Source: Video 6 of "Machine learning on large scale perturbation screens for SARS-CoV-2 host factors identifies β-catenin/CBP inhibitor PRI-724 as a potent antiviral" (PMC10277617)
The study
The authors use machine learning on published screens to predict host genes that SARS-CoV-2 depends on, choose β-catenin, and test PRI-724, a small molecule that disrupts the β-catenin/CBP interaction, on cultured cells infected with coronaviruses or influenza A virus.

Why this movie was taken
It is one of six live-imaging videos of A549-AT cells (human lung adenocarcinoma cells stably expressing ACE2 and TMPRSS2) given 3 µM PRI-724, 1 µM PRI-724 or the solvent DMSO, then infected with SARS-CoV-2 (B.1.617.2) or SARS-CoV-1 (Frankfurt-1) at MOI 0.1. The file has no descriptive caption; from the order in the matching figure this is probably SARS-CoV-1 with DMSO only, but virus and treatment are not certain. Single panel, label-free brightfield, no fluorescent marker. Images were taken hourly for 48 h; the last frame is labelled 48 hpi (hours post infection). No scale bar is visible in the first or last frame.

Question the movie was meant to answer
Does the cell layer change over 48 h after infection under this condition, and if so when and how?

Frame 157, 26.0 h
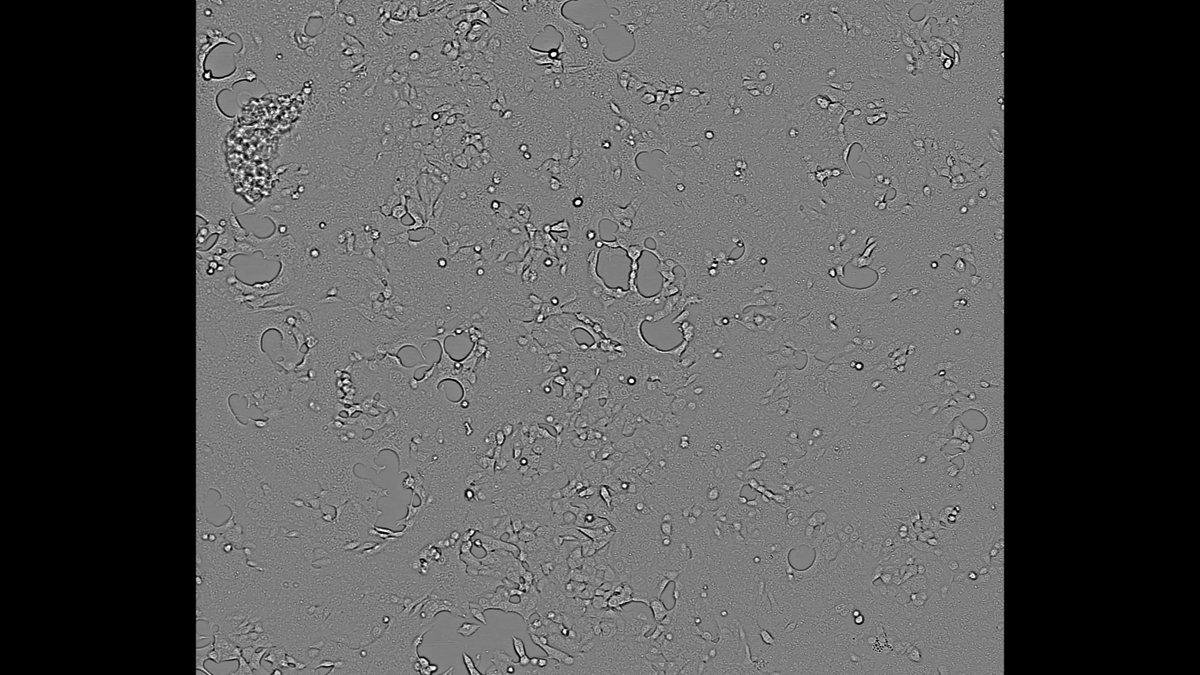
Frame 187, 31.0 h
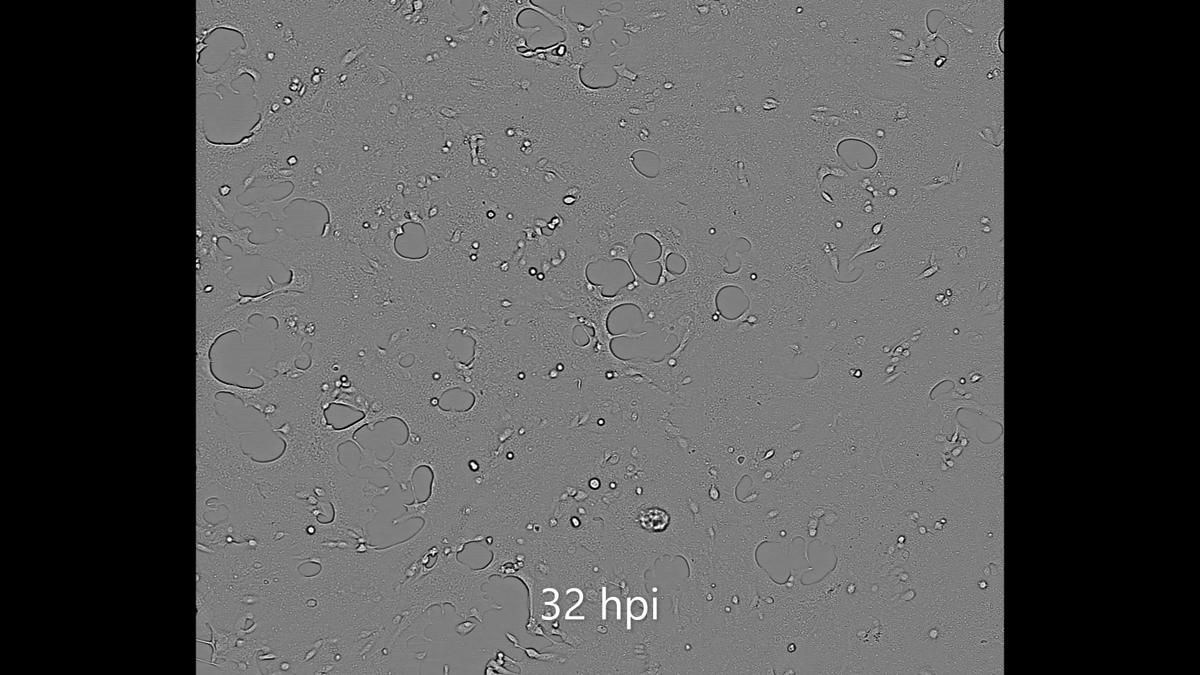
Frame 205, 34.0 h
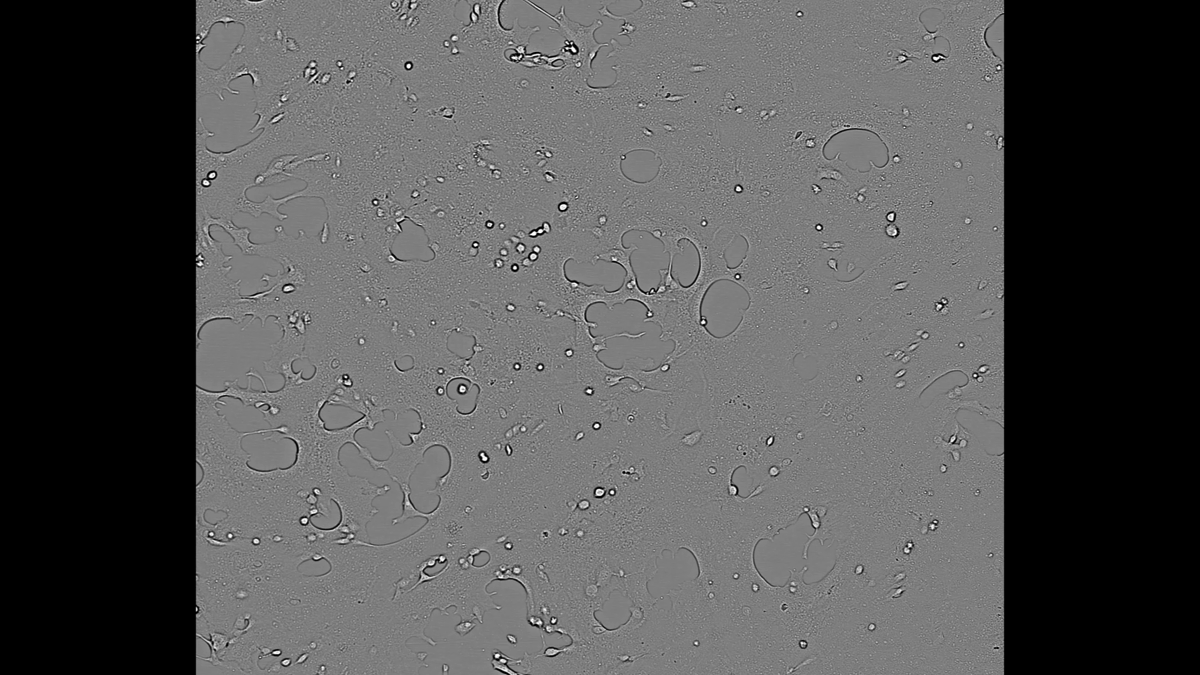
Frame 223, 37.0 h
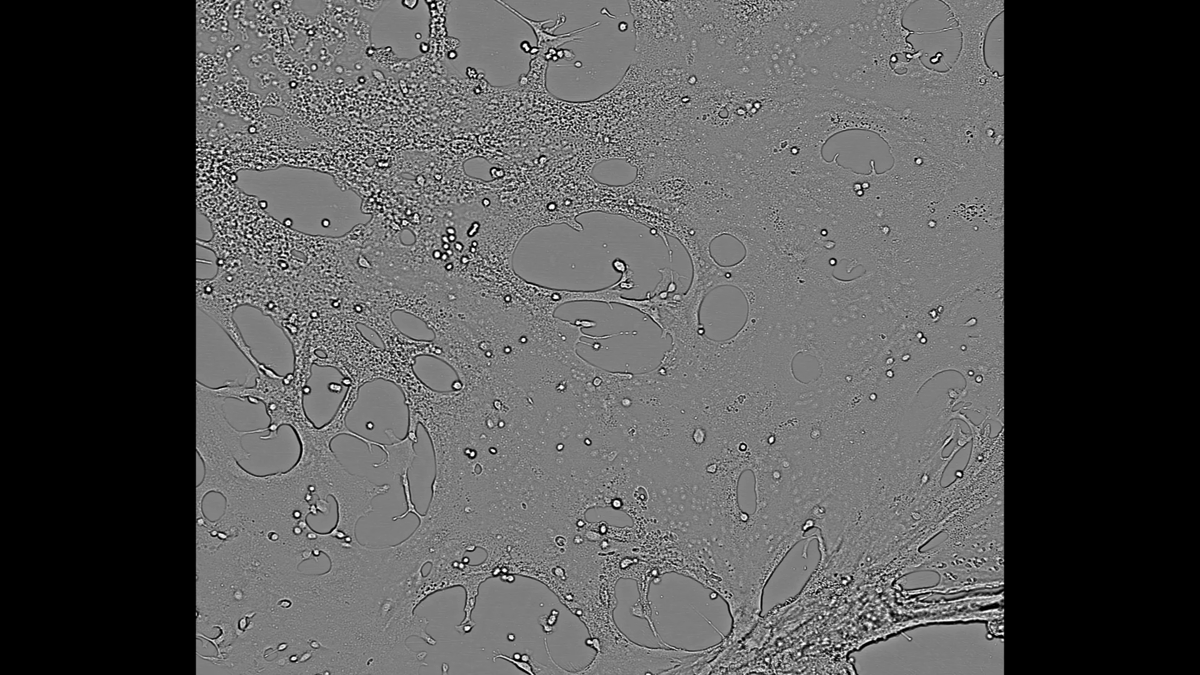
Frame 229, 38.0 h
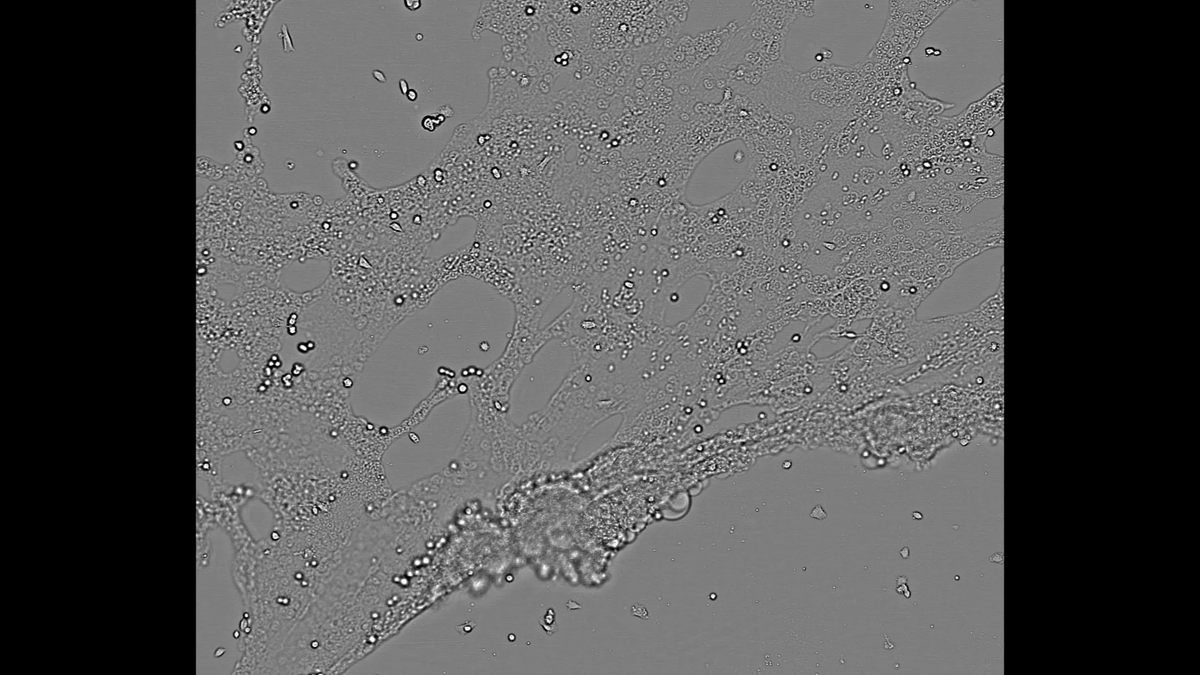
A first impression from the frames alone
One hole shrinks almost shut, pauses, then appears to reopen at the same site. Seen: a sizeable rounded hole at 26-27 h becomes a small remnant by 30-31 h, remains small at about 33 h, and is larger with a notched, heart-like outline by 34-35.5 h, without leaving its site. Earlier notes report the shrinkage but not the reopening. Inference: cytoplasm could still respread into bare substrate until about 31-33 h and then lost that ability as tension won. The reversal could therefore mark a change in the state of the layer several hours before its collapse.

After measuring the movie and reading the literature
Holes in a virus-fused cell sheet reverse direction
In a fused, infected cell layer a hole shrank nearly six-fold in five hours and then widened again at the same spot; 3 of 17 tracked holes did this cleanly, at different hours, while two others kept shrinking, so it does not mark one switch of the whole layer.

As a coronavirus-infected layer of A549-AT cells fuses, rounded windows of bare substrate appear in it, and from about 37 h the sheet peels away. The first reader saw one window shrink, pause and reopen, and proposed that the layer had lost the power to respread at 31-33 h. The observation holds; the proposed switch does not.

The predicted end of shrinkage at 32-34 h was tested and came out against the claim. Hole B fell from 706 to 493 px² between 32 and 35 h, and L shrank visibly until 36 h, though its last areas could not be segmented. Actin, force and viability cannot be tested in a label-free movie.

The window itself is well measured. The movie has one true image per hour. The hole near x=405, y=360 falls from 777 px² at 27 h to 133 px² at 32 h and returns to 373 px² by 36 h; a second segmentation gives the same curve. The centre hardly moves and shifts are small, so it is not another hole, and its rim never vanishes.

Of 17 tracked holes, four met the reversal criterion. Three are clean, turning at 29, 30 and 32 h; the fourth, G, is doubtful because a strand split it and one part left the contour; a fifth, C, is confounded by a bridge. Staggered turning points alongside holes that continue to close favour local control of each edge.

Shrinking hole-hours did become rarer, 26 of 87 before 33 h and 4 of 32 later (p=0.06), but L is missing from the late count. Edges advanced at 1.02 px/h before 30 h and 0.59 after, in 12 holes (p=0.08); three of the 12 went the other way, and opening speed did not change significantly (p=0.30). A gradual weakening is possible, not shown. Darker rims tend to go with growth (Spearman about -0.5, non-independent, with exceptions). That a thick edge is retracting and a thin one spreading is my inference.

No other movie gave a clear repeat, 0 of 5. Video 5, probably the same virus with 1 uM drug, forms similar holes after 38 h, but few sites were measurable; three readable ones lost area late and one partly rebounded. Videos 1-4 showed no comparable hole field in the frames sampled.

The source figure plots confluence and roughness, and its stills straddle the event; the passages read do not mention hole dynamics. The nearest paper opened describes reversible tunnels in toxin-treated endothelial cells. What remains new is the setting: one movie of an infected, fused sheet.

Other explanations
(a) Layer-wide loss of respreading at 31-33 h (first reader). For: fewer shrinking intervals late (26/87 to 4/32). Against: B and L still closed afterwards; two of the three clean reversals (I2, F) came before 31 h; p=0.06, and L's late shrinkage is missing from the late count and would weaken it. Two of the four late events are only a few percent (H, R), which pulls the other way. About 10%.

(b) An earlier, gradual layer-wide weakening from about 29-30 h. For: pooled closing flux 0.99-1.22 px/h at 26-29 h, 0.43-0.66 from 30 h. Against: by hole p=0.08; C, H and N closed faster later and D was unchanged; A turned only at 32 h; B and L kept closing; sites were hand-picked. About 20%. It can coexist with local control.

(c) Different hole, drift, focus or segmentation for A. Against: fixed centroid, small shifts, two segmentations in agreement. Under 3%. For G this rival is not excluded.

(d) Disturbance by the floating clump. It passes through the field, but none is seen on A during its four-hour regrowth. Under 5%.

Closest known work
Nearest, opened: PMC5490010. Toxin-induced tunnels in single endothelial cells open by cellular dewetting, are limited by an actomyosin cable, reseal by lamellipodia-like extensions, and reopen after laser ablation of the edge. Same: reversible hole size as a contest at the edge. Differs: single cells, toxin, minutes, reopening forced by laser; no virus or syncytium.

Opened: PMC13469578. Simulated monolayer holes grow, shrink, vanish and nucleate again, and edge state correlates with direction. Differs: a model of separate cells.

Opened: PMC8384103. Spike/ACE2 HeLa syncytia recorded growing and rupturing; the passages read describe no holes in a sheet.

Not opened, abstract only: PMC4309897, epithelial gap closure over non-adherent areas; PMC8362758, A549 cells with ACE2 and TMPRSS2.

What is left as new: spontaneous shrink-and-reopen of holes over hours in an infected, fused sheet, in 3 of 17 tracked holes of one movie.

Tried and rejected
Ray-casting areas leaked through rim gaps and were dropped (a first version crashed). Automatic whole-field segmentation mixed holes with smooth cytoplasm and was replaced by seeded watershed at hand-picked sites, failed frames removed by eye. Hole O failed and was excluded; L is not in the 17-hole reversal count. Sites were picked mainly from holes visible at 31 h, so early complete closures are undercounted and growth near 31 h may be over-represented. Thresholds for growing, shrinking and reversing were set after seeing the traces. G was first counted as a clean reversal and is now called doubtful. A layer-wide switch at 31-33 h was tested and rejected. Video 5 was measured once, with many unusable frames.

